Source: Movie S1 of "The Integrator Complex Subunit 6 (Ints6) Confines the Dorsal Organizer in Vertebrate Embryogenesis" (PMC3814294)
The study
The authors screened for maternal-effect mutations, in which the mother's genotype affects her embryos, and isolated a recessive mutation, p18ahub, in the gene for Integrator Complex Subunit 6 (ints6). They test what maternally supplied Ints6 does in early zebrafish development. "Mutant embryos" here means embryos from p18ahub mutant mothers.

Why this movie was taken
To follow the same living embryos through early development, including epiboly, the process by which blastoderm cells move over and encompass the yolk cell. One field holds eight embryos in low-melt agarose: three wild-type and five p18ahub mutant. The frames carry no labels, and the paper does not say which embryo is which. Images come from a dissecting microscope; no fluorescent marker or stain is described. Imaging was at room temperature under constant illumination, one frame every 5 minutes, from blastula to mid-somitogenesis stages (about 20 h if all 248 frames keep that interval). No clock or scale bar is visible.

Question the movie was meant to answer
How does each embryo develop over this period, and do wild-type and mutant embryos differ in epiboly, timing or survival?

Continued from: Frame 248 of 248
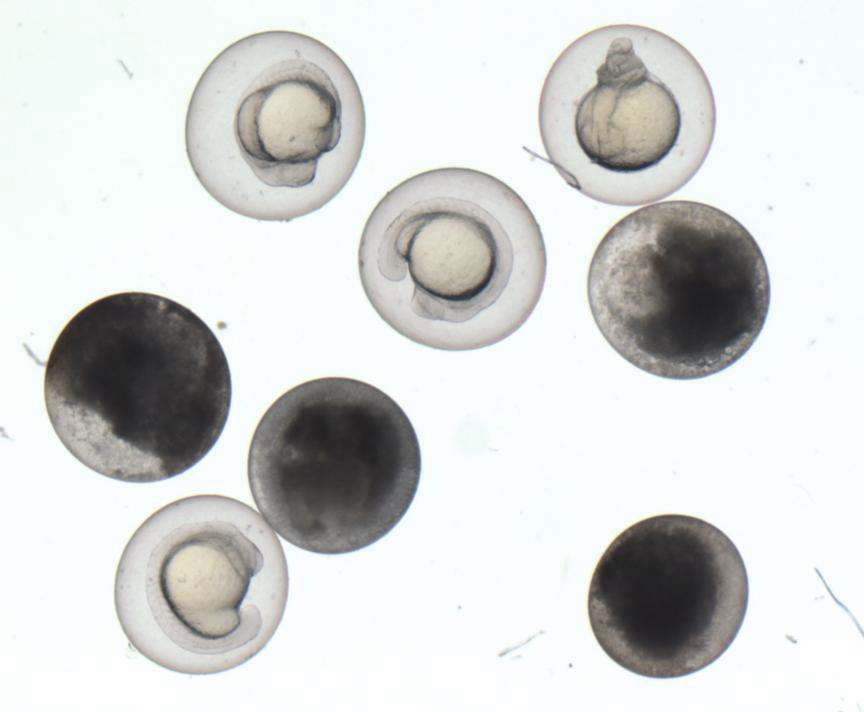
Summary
Zebrafish epiboly needs blastoderm cells to thin and spread while the yolk cell helps draw them vegetally; convergence and extension then build the axis. Early development depends on maternal products. All eight embryos began as intact blastulae (times assume 5-minute frames). By about 2.6 h, three were thinning ahead of the rest, and by 5.2 h they had probable germ rings. They laid out head and tail bud by 9.9 h and ended in somitogenesis at about 20.6 h, with somite boundaries visible in two of them.

The other five, presumed mutants, took two courses. Two lost their blastoderms before yolk lysis, the first by 7.3 h and the second by 9.9 h. Three spread late, reached probable germ-ring stage by 7.3 h, then elongated from about 10–12.5 h, tapering at the vegetal pole. Of these, the bean-shaped embryo herniated at about 15.7 h and burst by 16.3 h; the waisted embryo did so at about 18.4–18.5 h. The pear-shaped embryo survived, folded and misshapen.

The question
The movie answers this largely. It clearly shows three embryos developing in order and five developing abnormally: all five lag in epiboly (frames 32–63), two die after blastoderm loss (frames 89 and 120), two burst after deformation (frames 196 and 223) and one survives malformed (frame 248). The embryos are unlabelled, so assigning genotype from outcome is circular within this movie. The study's companion movie of six known mutants (Movie S2) supports the assignment: one loses its blastoderm and lyses early, five elongate and constrict, and none forms a normal body. Maternal Ints6 therefore probably supports timely epiboly, blastoderm survival and body shaping. Viewing angle and rotation prevent measuring percent epiboly or confirming its completion. The cause of constriction, including dorsalization, is unresolved, and so few embryos cannot give reliable frequencies.

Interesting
First, death takes two routes: cell loss before yolk rupture, or rupture of a cohesive, squeezed body. I am fairly sure of the order in each pair, and Movie S2 has one death of each broad kind. Embryos of same-genotype mothers took both routes there, so the difference could reflect variable residual Ints6 activity or chance in separate requirements. Live membrane and death markers, with graded *ints6* mRNA rescue, could distinguish these.

Second, constriction does not have to kill. The pear-shaped embryo's yolk withdrew from its neck into a round body, whereas the two that burst deformed or pinched the yolk itself (frames 182–196). Yet in Movie S2, embryos whose yolk was also pinched kept it intact as the tissue recoiled toward one pole, so geometry alone does not decide survival; whether the yolk membrane holds may matter more. The vegetal taper and midline resemble BMP-deficient embryos, which elongate after normal epiboly [PMC8569018], and fully dorsalized embryos frequently lyse [PMC5658070]. A contractile margin can also burst yolk, as in *betty boop* mutants, but there it acts at half epiboly [PMC2652113], earlier than here. Phospho-Smad5 staining, dorsal and paraxial markers and BMP rescue would test dorsalization, while myosin imaging and laser cuts would test cortical tension.

Third, the embryo with the tall, notched cap at frame 1 died first. Its shape could reveal an adhesion or yolk-cell defect before epiboly, but another embryo with a raised cap lived past 18 h, so confidence is low. Imaging many genotyped clutches from cleavage would show whether cap shape predicts outcome.

